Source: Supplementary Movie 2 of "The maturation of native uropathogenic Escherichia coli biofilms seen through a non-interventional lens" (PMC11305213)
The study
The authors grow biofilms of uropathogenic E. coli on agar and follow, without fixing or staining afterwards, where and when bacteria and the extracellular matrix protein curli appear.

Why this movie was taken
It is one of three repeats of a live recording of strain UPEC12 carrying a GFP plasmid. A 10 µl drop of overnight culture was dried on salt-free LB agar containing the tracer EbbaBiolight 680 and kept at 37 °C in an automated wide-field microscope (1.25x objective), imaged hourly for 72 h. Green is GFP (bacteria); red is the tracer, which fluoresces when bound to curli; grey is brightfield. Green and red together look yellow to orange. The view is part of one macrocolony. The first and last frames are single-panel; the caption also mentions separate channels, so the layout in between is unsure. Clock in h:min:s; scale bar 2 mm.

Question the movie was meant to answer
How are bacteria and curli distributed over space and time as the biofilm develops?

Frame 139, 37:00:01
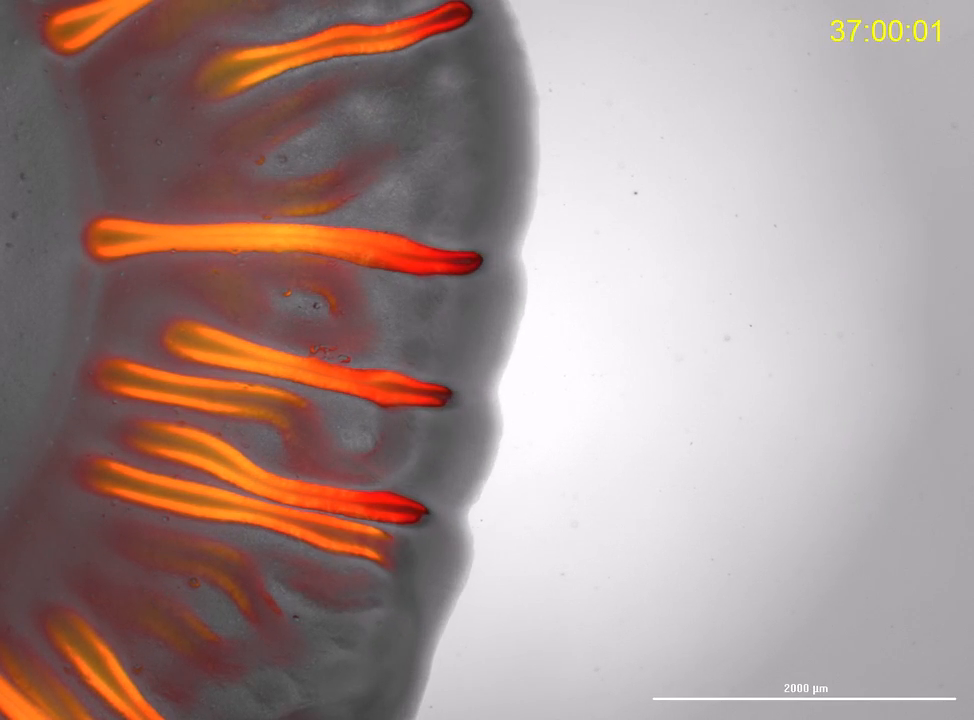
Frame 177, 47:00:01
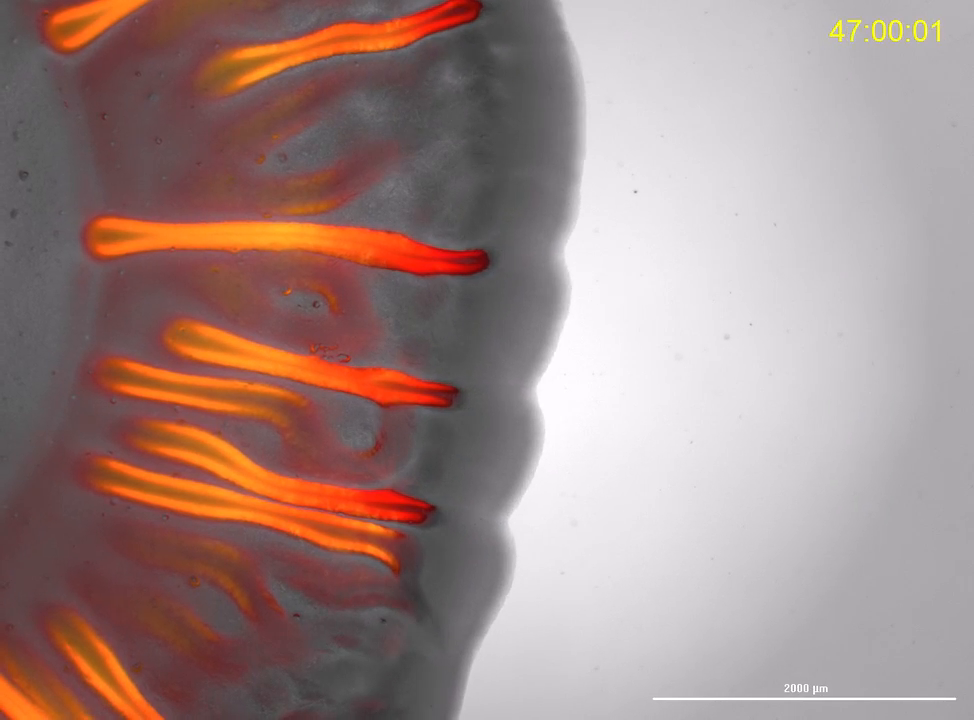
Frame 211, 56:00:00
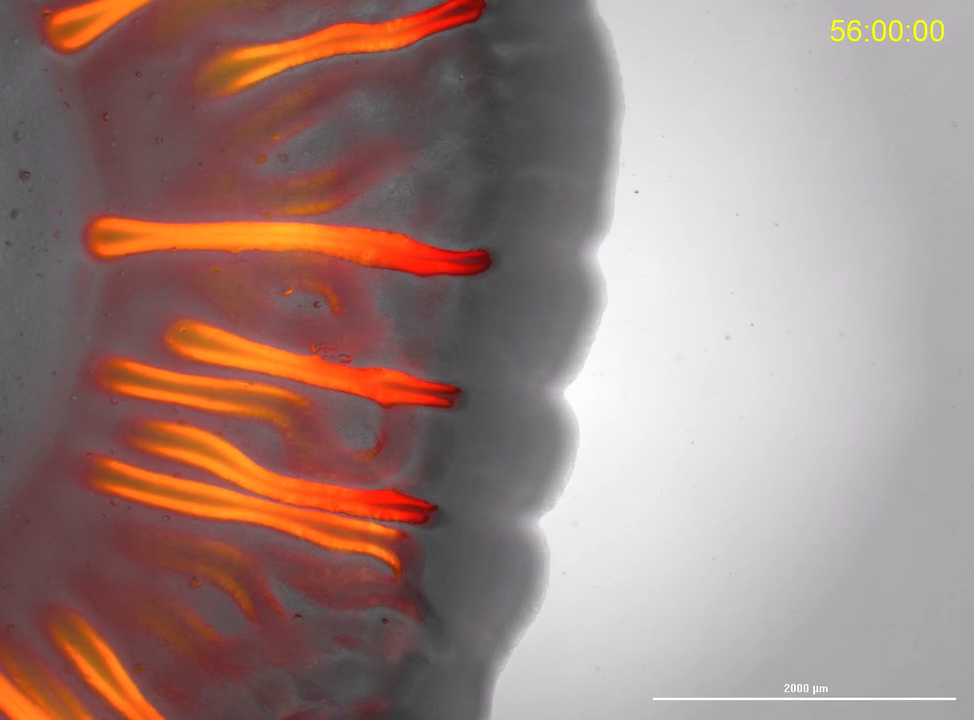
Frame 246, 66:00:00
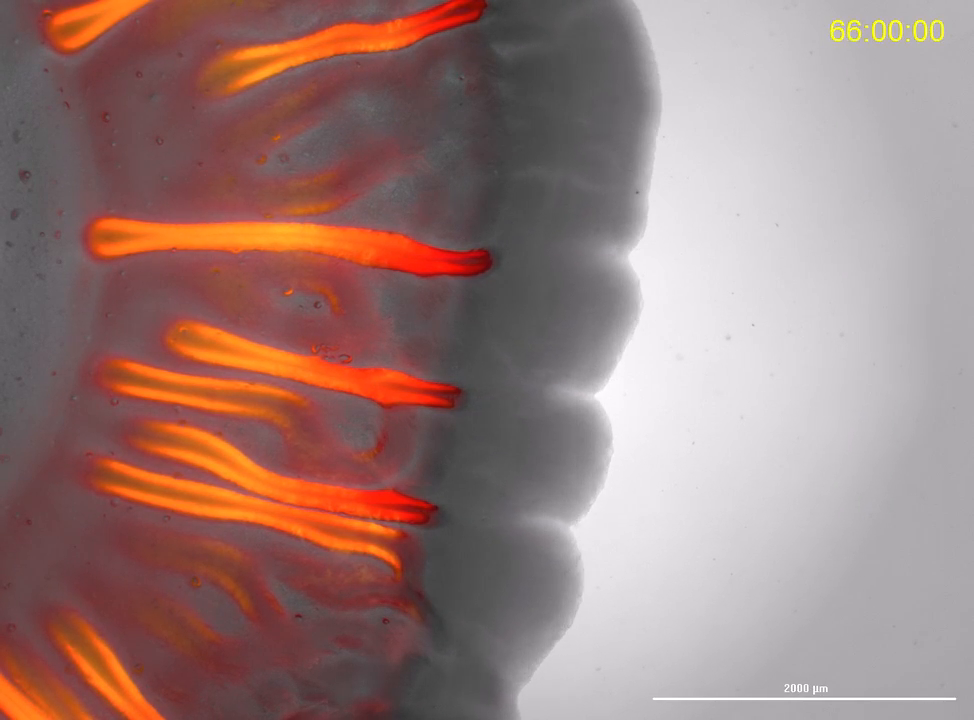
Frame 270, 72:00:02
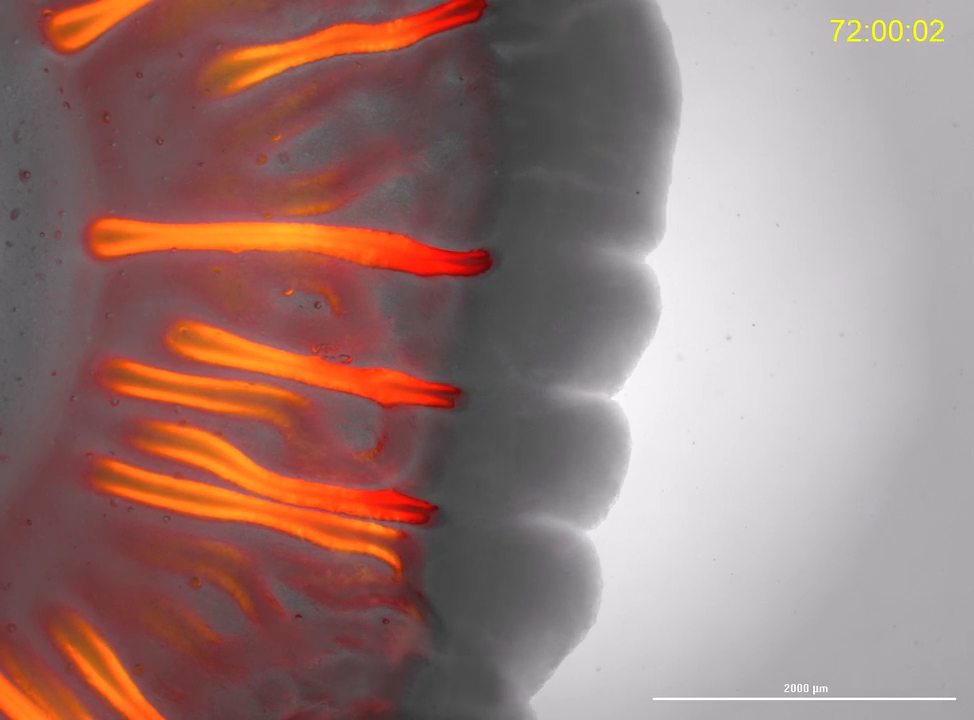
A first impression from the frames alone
Curli labelling stops at a sharp, persistent border near the 30 h front, although the margin beyond is optically dense. Seen: valley tracer creeps outward until it reaches about the level of the ridge tips, then ends abruptly. The ground just beyond stays unlabelled to 72 h, although it was colonised by 37 h. In brightfield that inner margin becomes as dark as or darker than the valleys inside it, even over brighter illumination, which weakens the idea that it is simply too thin to show signal. Inference: cells arriving after about 30 h may follow a different programme (nutrients, oxygen, accumulated waste or selected curli-off variants). Alternatively, tracer in the agar may be depleted or unable to enter. The fluorescence overlay lightens the valleys, so opacity needs raw brightfield.

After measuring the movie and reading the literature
Late colony margin stays free of curli label
In three of three E. coli colonies the rim added after about 30 hours showed almost no visible curli label; the paper already reports this curli-free outer region, and between the ridges the border is gradual rather than abrupt.

An E. coli colony on tracer agar first builds a folded ring rich in curli, then spreads as a flat margin. The first reader saw curli label end abruptly near the 30 h front although the ground beyond is optically dense. What decides the cause, a curli reporter, antibody, fresh tracer or thickness, cannot be tested in these clipped overlays.

The border is real. At 72 h the outermost label lies within 200 µm of the 30 h front in 483/530 rows of the main movie and in 468/530 and 369/530 rows of the repeats; in none of the three does any row exceed +30 px. Rows are not independent, and some (47, 62, 161) carry no label near the front. The opacity claim holds for the inner margin in 3 of 3 movies; farther out it is lighter.

Youth alone does not explain it. Compared 36 h after arrival in the main movie, 166/171 ridge rows (four ridge blocks) are labelled at -20 px and 0/171 at +20; valley rows fall from 198/359 to 0/359.

Three results go against the wording. Valley label fades gradually instead of ending sharply. Its edge was still creeping outward at 66-72 h, with a lag growing from 14 to 42 h. In the repeats the valleys are almost as unlabelled as the margin (16/344 and 21/445 rows at -60 px), so there the step is where ridges and a rim fold end, and folding may matter as much as curli. Clipping sharpens everything: the margin is pure grey, and GFP shows in only 0-3% of its pixels.

The strongest evidence for a curli-poor margin is in the source paper: 2-photon images show the outer region as a thick mat of GFP bacteria without red, and the text describes non-ECM-expressing bacteria spreading after 24 h. Its outer ROI has red near 8 RFU, not zero, against about 140 in the ridge. Its regional qPCR does not include the outer region. Supplementary Figures 2 and 4 also show this experiment, but I could read only their legends.

Why late ground lacks curli is untested. Matrix appearing behind a growing rim is known in E. coli and Salmonella colonies. Tracer shortage is not excluded. A similar time in three movies disfavours rare variants, by inference.

The main finding is therefore real but already published. What remains is small: alignment with the ~30 h front in three movies, and a lengthening valley delay in one.

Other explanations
1. Maturation delay (margin would label after 72 h). For: lag lengthens 14 to 42 h outward and the valley edge still moves. Against: at equal age 36 h, 198/359 valley rows at -20 px and 0/359 at +20. A delay that grows with distance is not excluded: about 30% as a contributor.
2. Folding rather than curli ends at the border: folds pile up label and pass the display floor, flat ground does not. For: unlabelled valleys in both repeats. Against: main valleys are labelled and still decline to the border; the flat outer mat has no red in 2-photon. About 25% as a contributor.
3. Display floor: sharpens the edge and hides GFP too; cannot alone make the contrast, as source ROI 4 red is ~8 against ~140 RFU in ROI 3. About 10% as main cause.
4. Tracer depletion or exclusion: label at -100 px still rises from 44 to 46 at 68-72 h, but at -150 px it is flat at 79. No direct test: about 10%.
5. Thin margin: against, transmittance and the 2-photon section; but opacity is not thickness and the authors suggest scattering. About 5%.
6. Curli-off variants: a similar time in 3 of 3 movies argues against (inference). About 5%.

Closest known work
PMC11305213 (source, opened): nearest; the same late outer region without ECM in the same movies. Left as new: the border lies near the ~30 h front in 3 of 3 movies, and the graded valley lag in 1 movie.
PMC8605384 (opened, passages): Salmonella Enteritidis on Ebba680 agar, 28 °C; fringe predominantly green throughout, growth precedes ECM, random GFP loss at the fringe. Differs in species, temperature, and a fringe present from the start rather than a late wide zone.
PMC6119863 (opened, passages): E. coli AR3110; matrix starts behind the outer rim and thickens in older areas. Same general rule; sections and reporters, another strain.
PMC3936827 (opened, passages): E. coli 'corona' inside semisolid agar, CsgD-independent; a different structure.
PMC3604763: tried, not in the open collection.

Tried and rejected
- Stage drift as the cause: about 2 px or less after 37 h.
- Overlay tint as the cause of the opacity match: repeats with almost unlabelled valleys agree.
- Sudden slowing of the front at 30 h: speed falls smoothly from ~10 px/h (18-22 h) to 6.5 (30 h) and ~3.5 (after 48 h), a check.
- Constant age delay: rejected by the equal-age test in the main movie.
- Long-standing valley border: rejected, the edge arrives near 66-72 h.
- Overlay as proof of zero curli: rejected, GFP is largely hidden there too.

